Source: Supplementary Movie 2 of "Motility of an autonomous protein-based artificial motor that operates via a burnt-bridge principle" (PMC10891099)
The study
The authors build microscale beads (2.8 µm diameter, 1.6 g/cm3) carrying many trypsin proteases, which can bind and cut peptides presented on a polymer-coated surface (the peptide "lawn"). They track the beads on flat lawns and in microfabricated channels, and compare them with particles on peptide-free (bare) surfaces. There are no living cells.

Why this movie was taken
It shows Lawnmowers in channels with peptide lawn on the floor. Channels are 2.2 µm wide and 0.5 µm deep, with polymer resist walls and a SiO2 floor; gravity partly confines the beads. Channels run in two orthogonal directions, horizontal and vertical, in one field, as a control for background flow. Brightfield imaging by light reflected from the silicon substrate; no fluorescent marker. Imaged at 1 frame/s, played at 50 frames/s; no clock printed. Scale bar 50 µm. Yellow boxes mark regions enlarged in Movies 3 and 4. Answering a reviewer, the authors attributed some marks at the left to scratches on the chip.

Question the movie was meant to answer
How do the beads behave over time in peptide channels of the two orientations?

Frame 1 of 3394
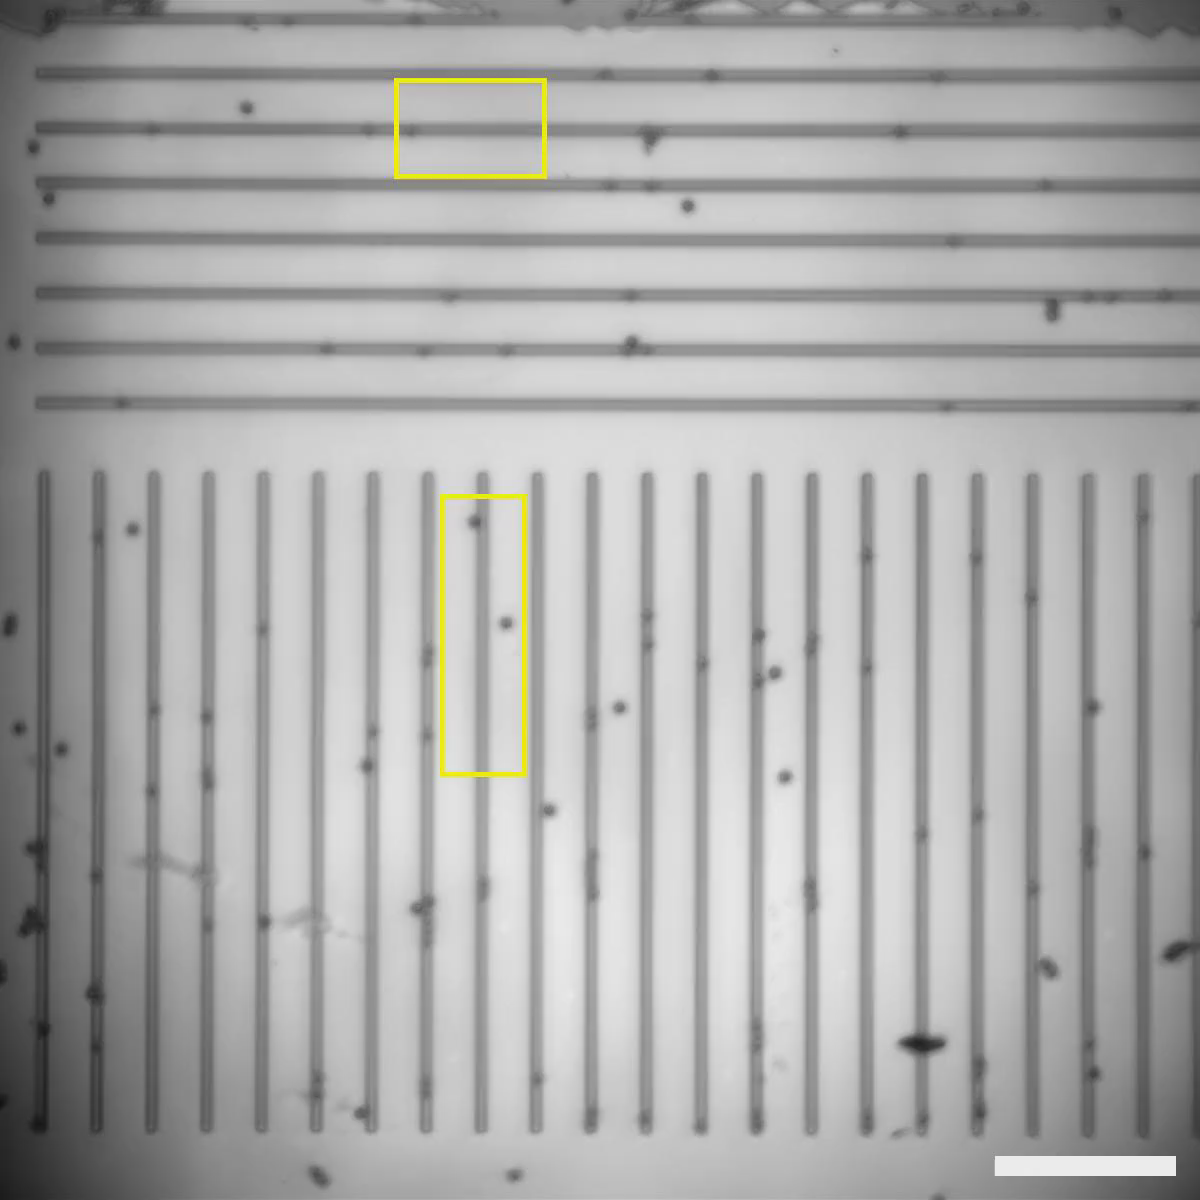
The Lawnmower is a bead-sized motor with no cells and no stored fuel: its many trypsins bind lawn peptides, cut them and let go, so the substrate is both foothold and energy source. Cleavage leaves spent peptide behind, and a bead that rebinds preferentially to uncut peptide should be biased away from where it has been, a "burnt-bridge" mechanism. Thermal motion supplies the steps, while the bonds act as brakes as well as rectifiers.

The channels reduce this search to one dimension. A 2.8 µm sphere settling into a 2.2 µm slot dips about 0.53 µm, just enough to touch a floor 0.5 µm down, so only a small cap of trypsins can reach peptide. By my estimate, climbing out costs roughly 8 kT, so escape should be uncommon but possible. Drift from flow would favour one direction across the field, whereas motor-driven motion should follow each channel's own axis.

At the start, beads are already scattered through channels of both orientations, many singly and some in clusters that may jam or share a track. Others rest on the resist between channels, where no lawn is expected. One frame cannot tell whether a bead is tethered, diffusing or permanently stuck.

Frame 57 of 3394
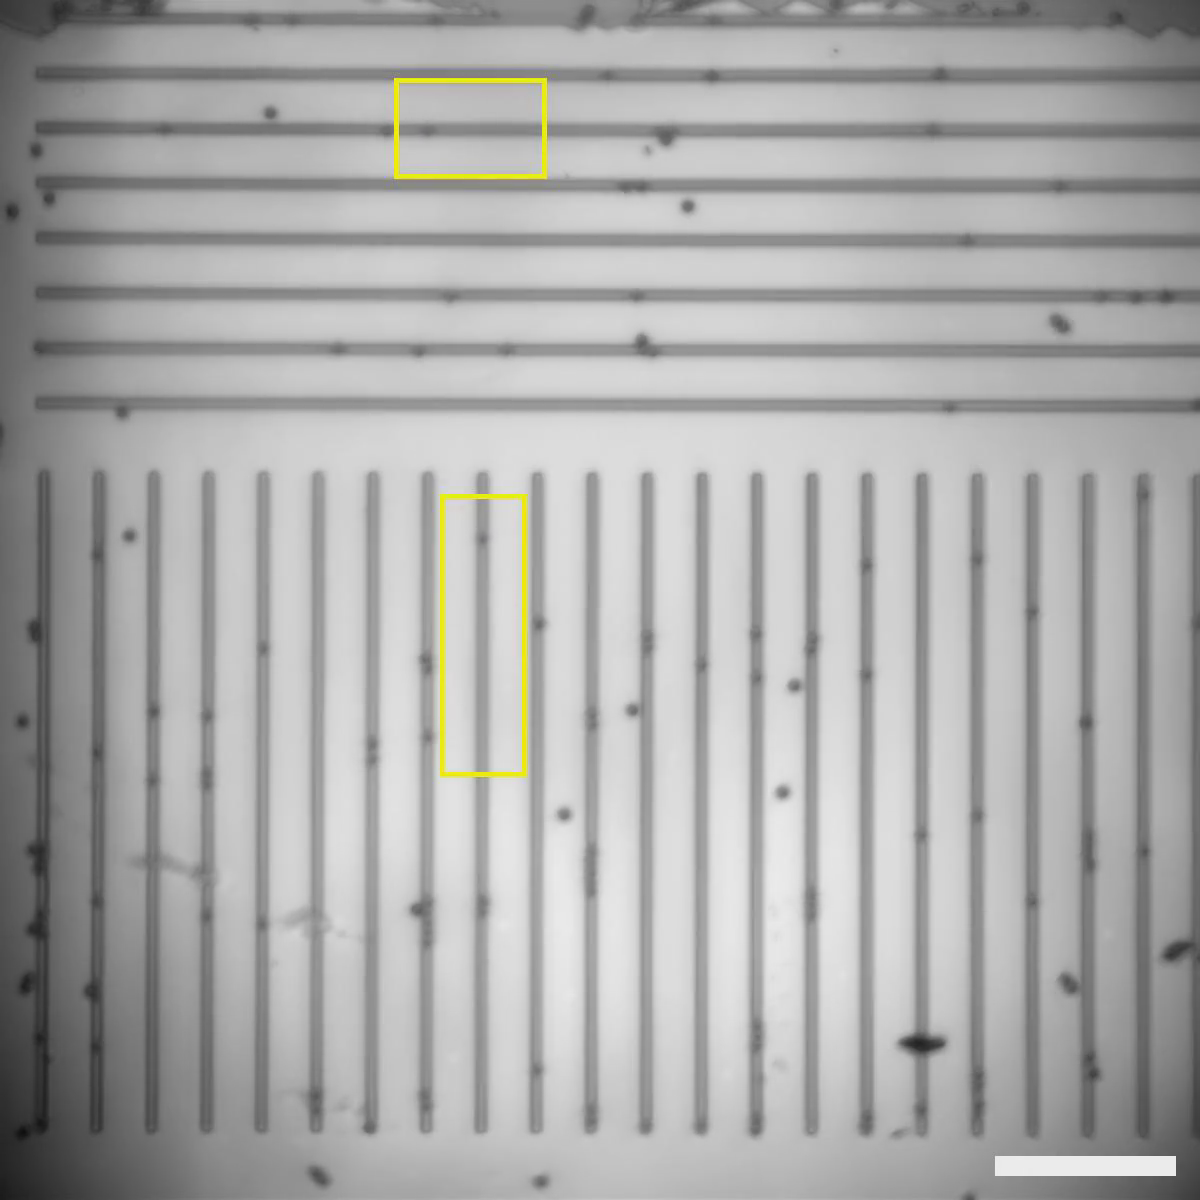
Beads on the resist are still exploring in two dimensions, and the channels capture them: within the upper vertical channels, one bead drops in within the first ten seconds and another enters the adjacent channel by about half a minute. Capture probably reflects random motion plus gravity. One bead now sits beside the lowest horizontal channel where a confined bead was, probably a rare escape.

Many confined beads have moved along their channels by about 3–7 µm, while close neighbours barely shifted. That contrast suggests differing attachment, with the still beads held by many trypsin–peptide bonds, by nonspecific sticking or by jamming.

The direction calls for caution. Most resist beads, which have no lawn to cut, shift rightward and slightly downward, and most mobile beads in horizontal channels also move rightward. Weak flow or chip tilt probably contributes. Vertical-channel beads move both ways, so motor-driven motion remains possible but cannot yet be separated from drift and diffusion.

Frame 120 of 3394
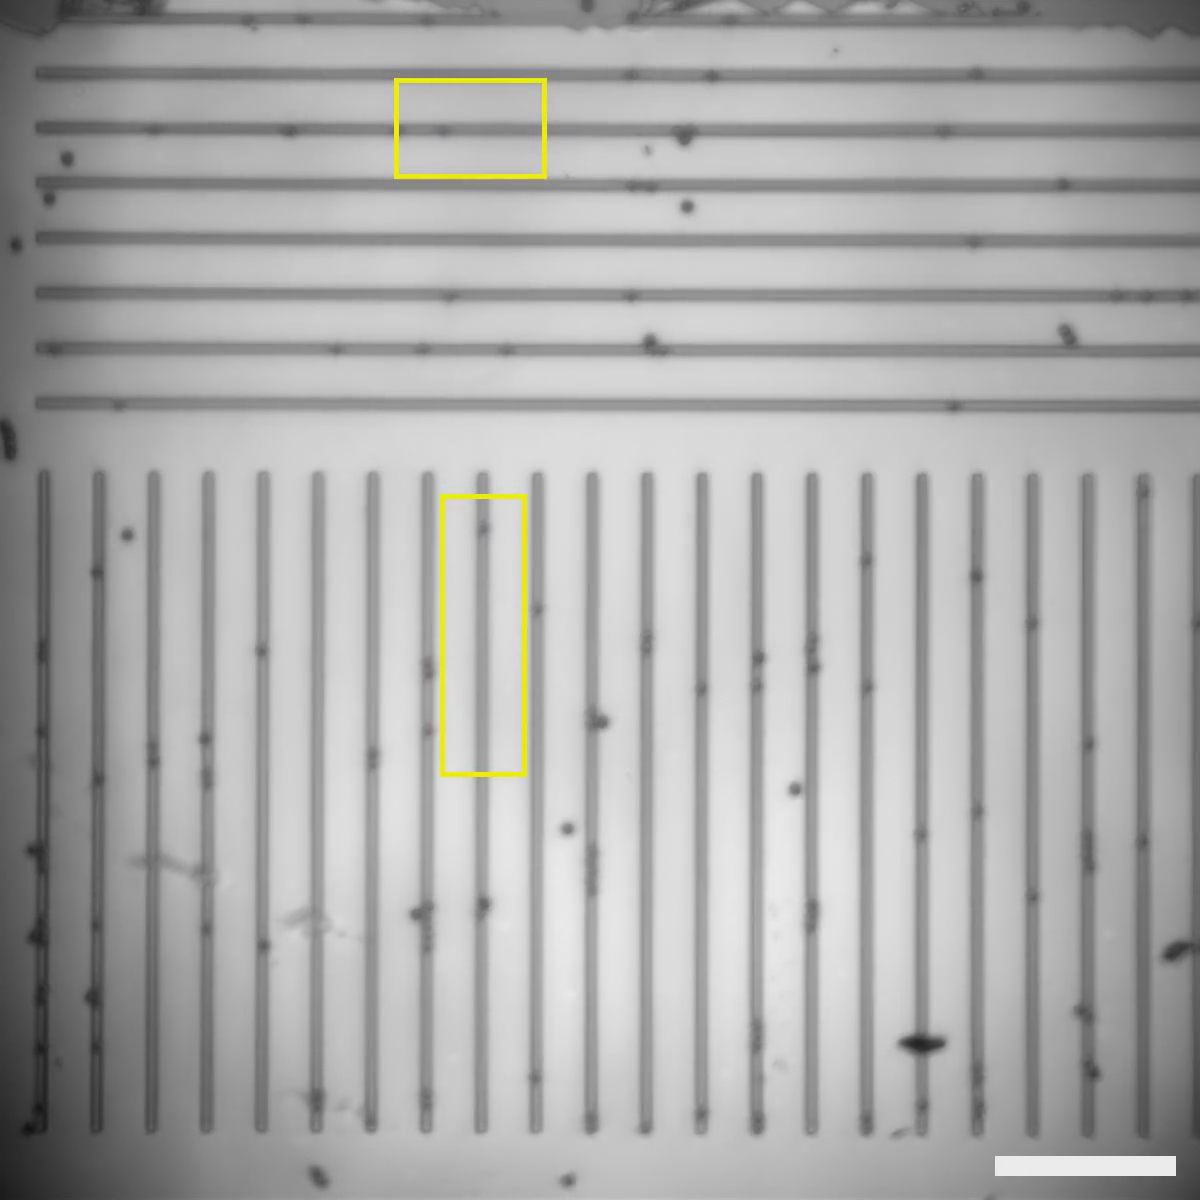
The channels keep collecting beads while those inside continue to move independently. At least four more resist beads drop in, two of them into the outermost left vertical channel. The suspected escapee beside the lowest horizontal channel slips back in, so that excursion was brief, as expected for a shallow gravitational trap.

Confined beads cover very different distances in this minute: some barely shift while others travel 5–10 µm. My estimate for wall-hindered diffusion is about 2–3 µm, so the longest runs probably need some bias. Much of that could be drift, because horizontal-channel beads still go mainly right and vertical-channel beads now mostly go down.

Drift is not the whole story. In one left-hand vertical channel two beads appear to close from opposite sides until they nearly touch, and a central resist bead wanders about 8 µm left to a channel lip. Diffusion, or cleavage-rectified steps in the confined beads, could explain such exceptions. Barely moving neighbours point again to bead-specific binding, sticking or jamming.

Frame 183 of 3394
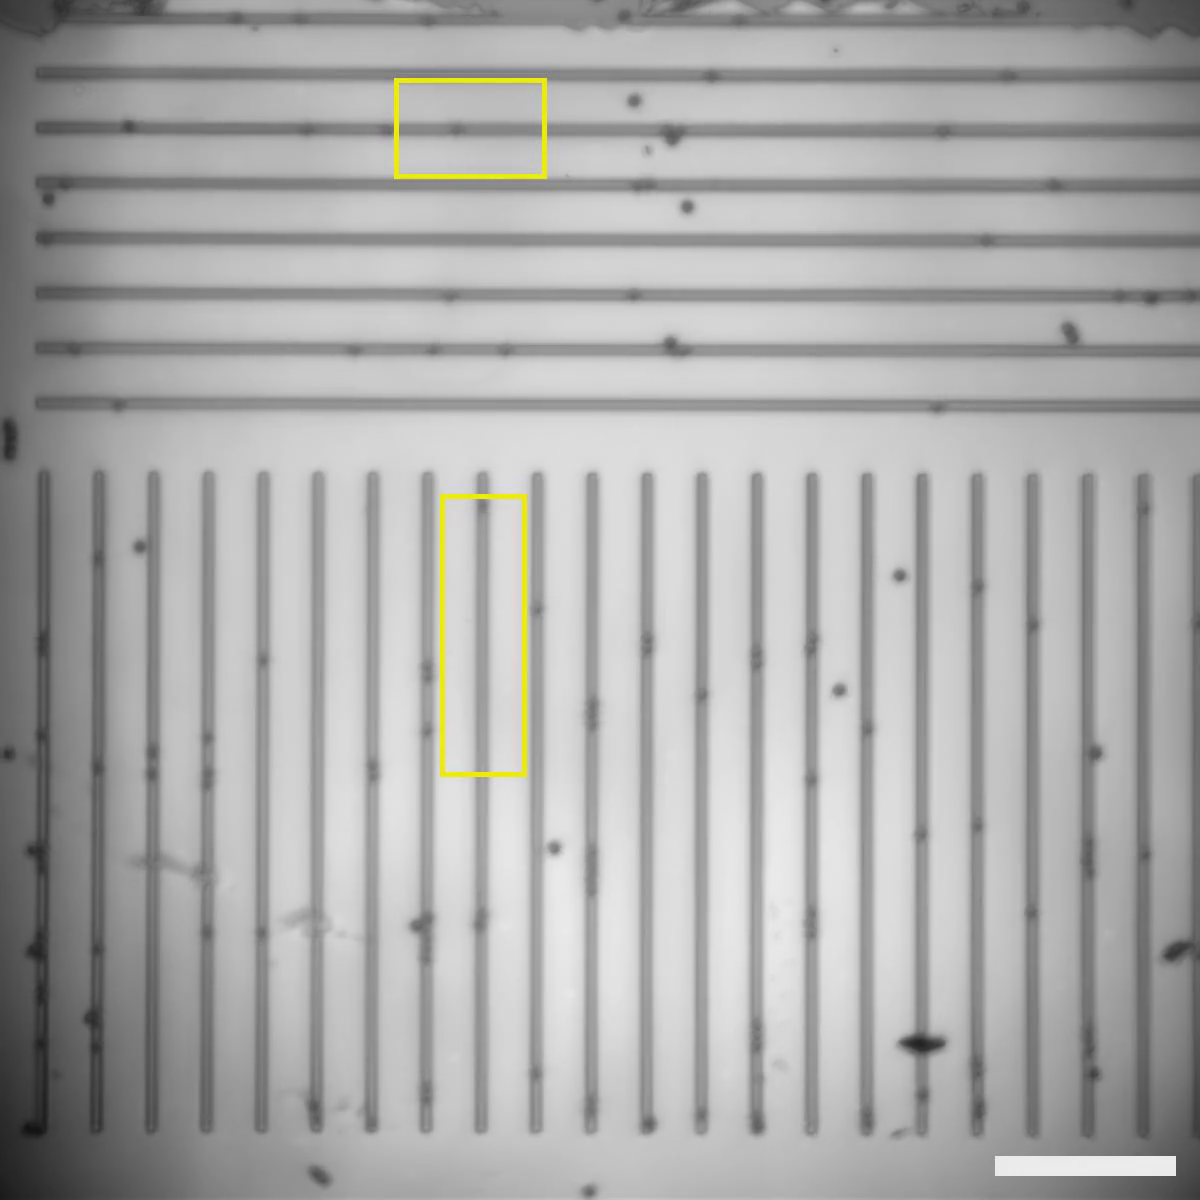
The channel trap leaks in both directions: beads are captured, but several also climb out, so escape is less rare than I suggested. Three confined beads, two from right-of-centre vertical channels and one from an upper horizontal channel, emerge onto the resist early in this minute. A fourth probably sits on a right-hand channel's lip by the end. With a barrier near 8 kT and dozens of beads, thermal escape at this rate is plausible, provided few or no trypsin–peptide bonds hold those beads. At least four others drop in, including one that had sat beside a cluster.

The upper bead in the boxed vertical channel moves about 6 µm toward that channel's upper end, while a bead in another vertical channel runs about 12 µm the opposite way. Horizontal beads mostly go right, but several go left. Uniform drift cannot explain all this; diffusion or cleavage-biased stepping could. Two beads in one central channel close up and stay together, perhaps jammed or bridged, while several neighbours remain still.

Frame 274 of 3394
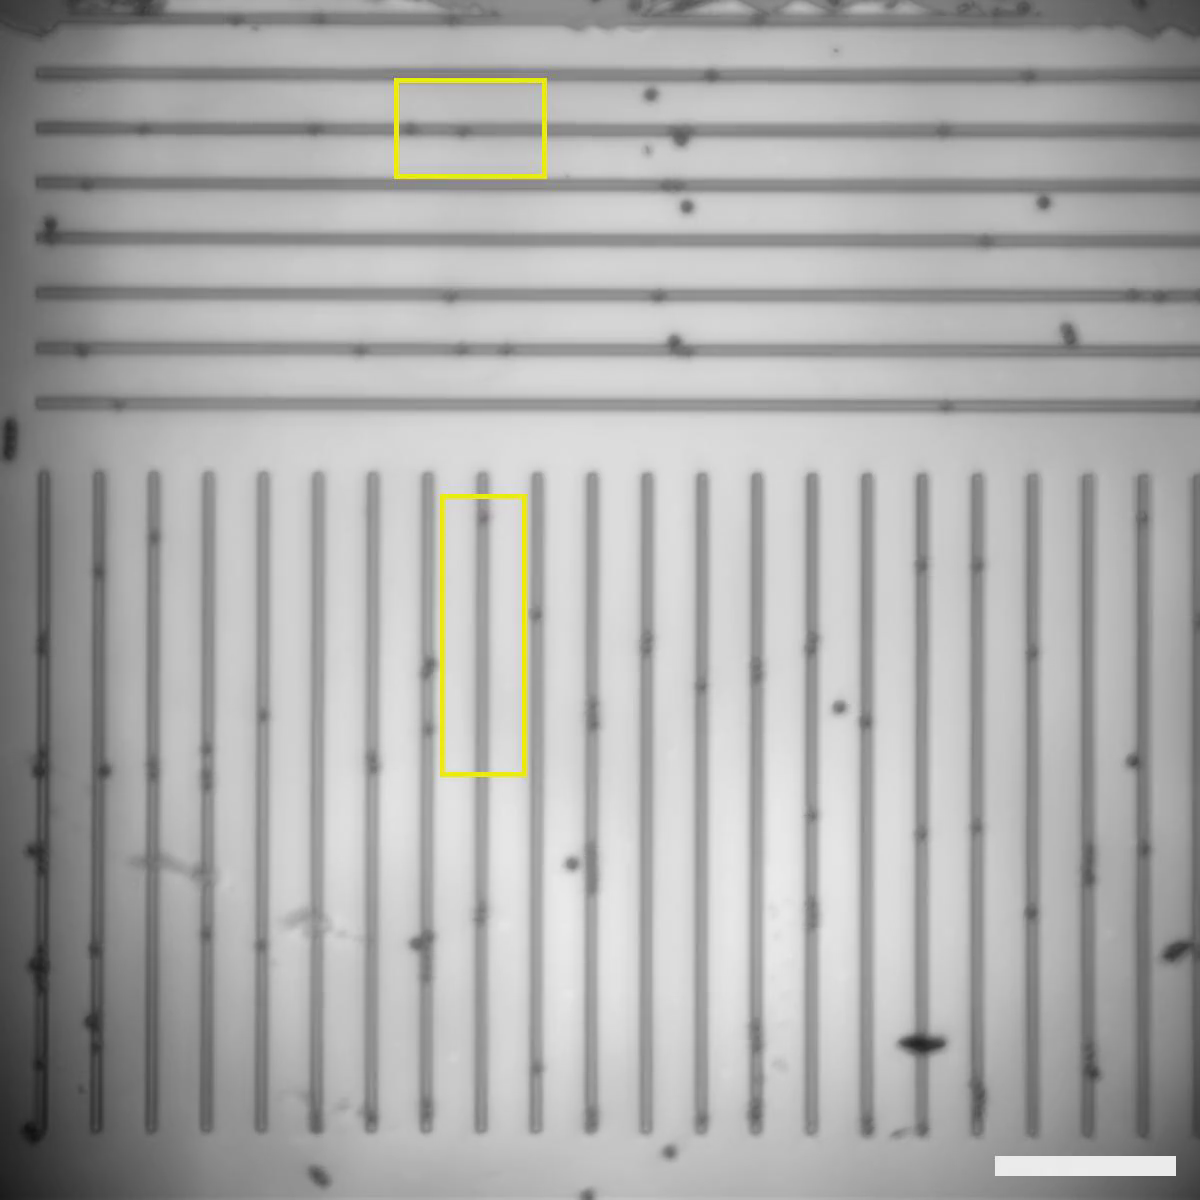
Drift now looks like a larger share of the motion. Over these 91 s every horizontal-channel bead that clearly moves goes rightward, by about 2–8 µm, including a pair in an upper channel that travels together. Mobile resist beads also go mostly right or down. Several confined neighbours stay put, as expected if bonds, sticking or jamming hold them against the same push.

Vertical channels remain mixed. One bead runs about 15 µm downward and others 7–8 µm, while one on the right climbs about 6 µm. The longest run comes in two bursts of about 6 and 8 µm, each within half a minute, around a pause of only some 12 s; diffusion on top of drift can produce that, so it need not mark release and retethering. The boxed vertical bead gives back about half of its earlier climb; this retracing weakens the case for strict burnt-bridge rectification, although one pass need not exhaust the peptide.

Exchange continues: at least two resist beads drop in, while the right-hand lip bead and an upper horizontal-channel bead reach open resist. Another probably leaves through a vertical channel's lower end.

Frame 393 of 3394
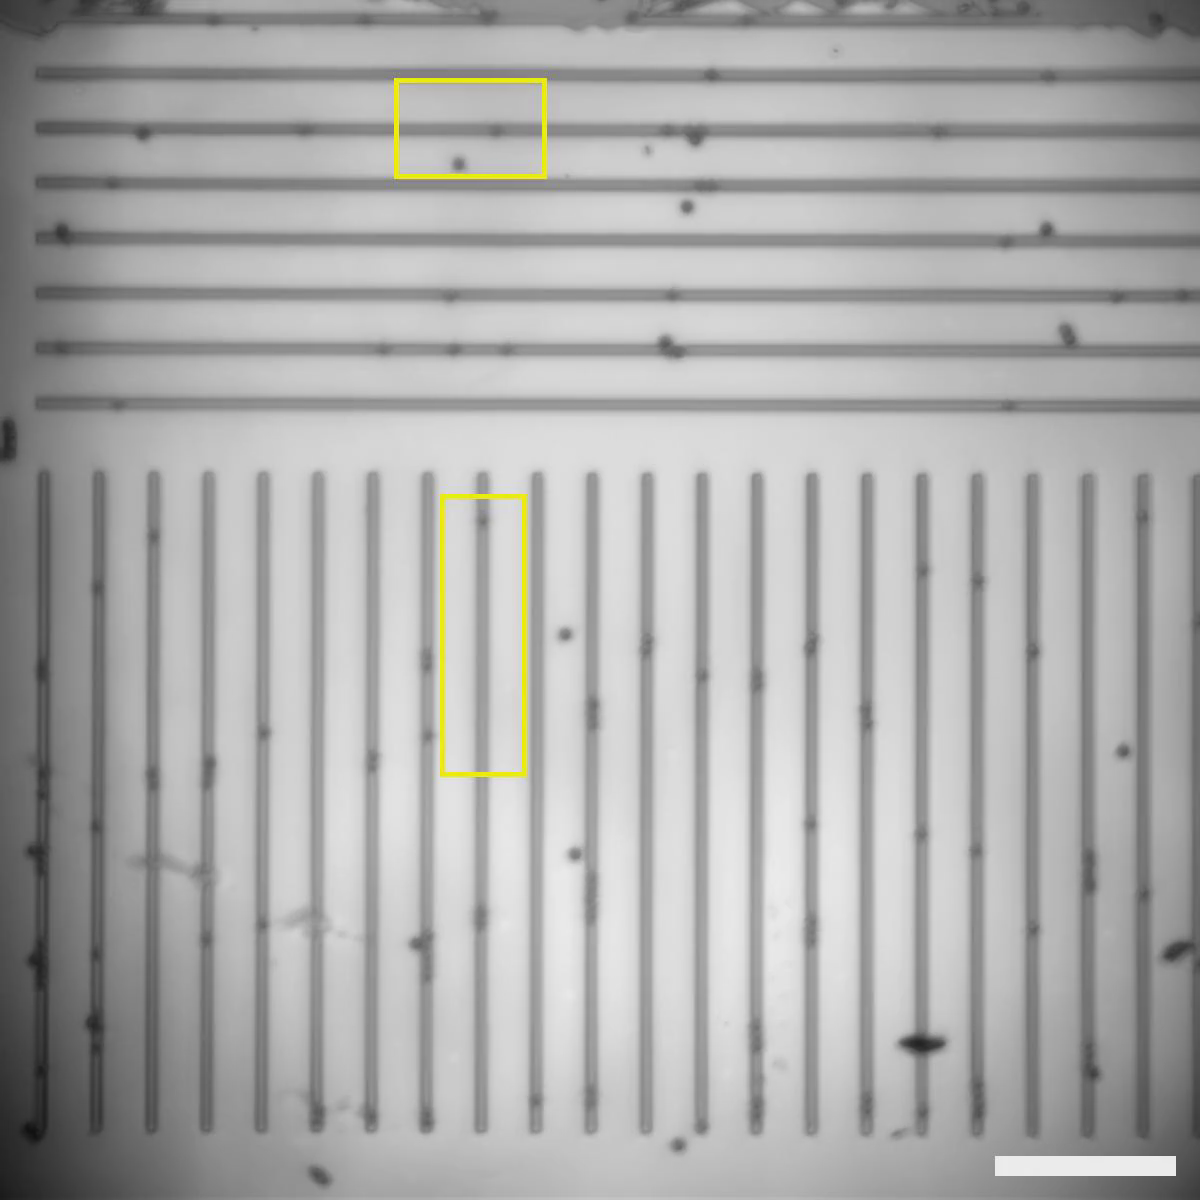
One Lawnmower now makes the clearest directed run so far: in the lowest horizontal channel it covers about 17 µm rightward in 119 s, advancing fairly steadily before a brief reversal. Diffusion as fast as the mobile beads show would give 4–5 µm in this time, so something biases it. Cleavage-rectified stepping fits, but rightward flow could still help.

Other Lawnmowers start to stop completely. The leading bead in the boxed horizontal channel rises briefly onto its lip, drops back, ends about 9 µm farther right and is still by the end, while the bead behind it climbs out onto resist. A bead chain in the channel left of the boxed vertical one also becomes fixed early in this interval. Many trypsin–peptide bonds, sticking or, for the chain, jamming could hold them.

Elsewhere three horizontal-channel beads go left by 3–6 µm. Most vertical runs go down, by about 12–15 µm at most, the longest by a bead that has just slipped off its lip, while two climb about 3–6 µm. The boxed vertical bead moves up slightly and returns, more like diffusion than strict burnt-bridge travel. Captures also continue, and one bead climbs from a vertical channel.

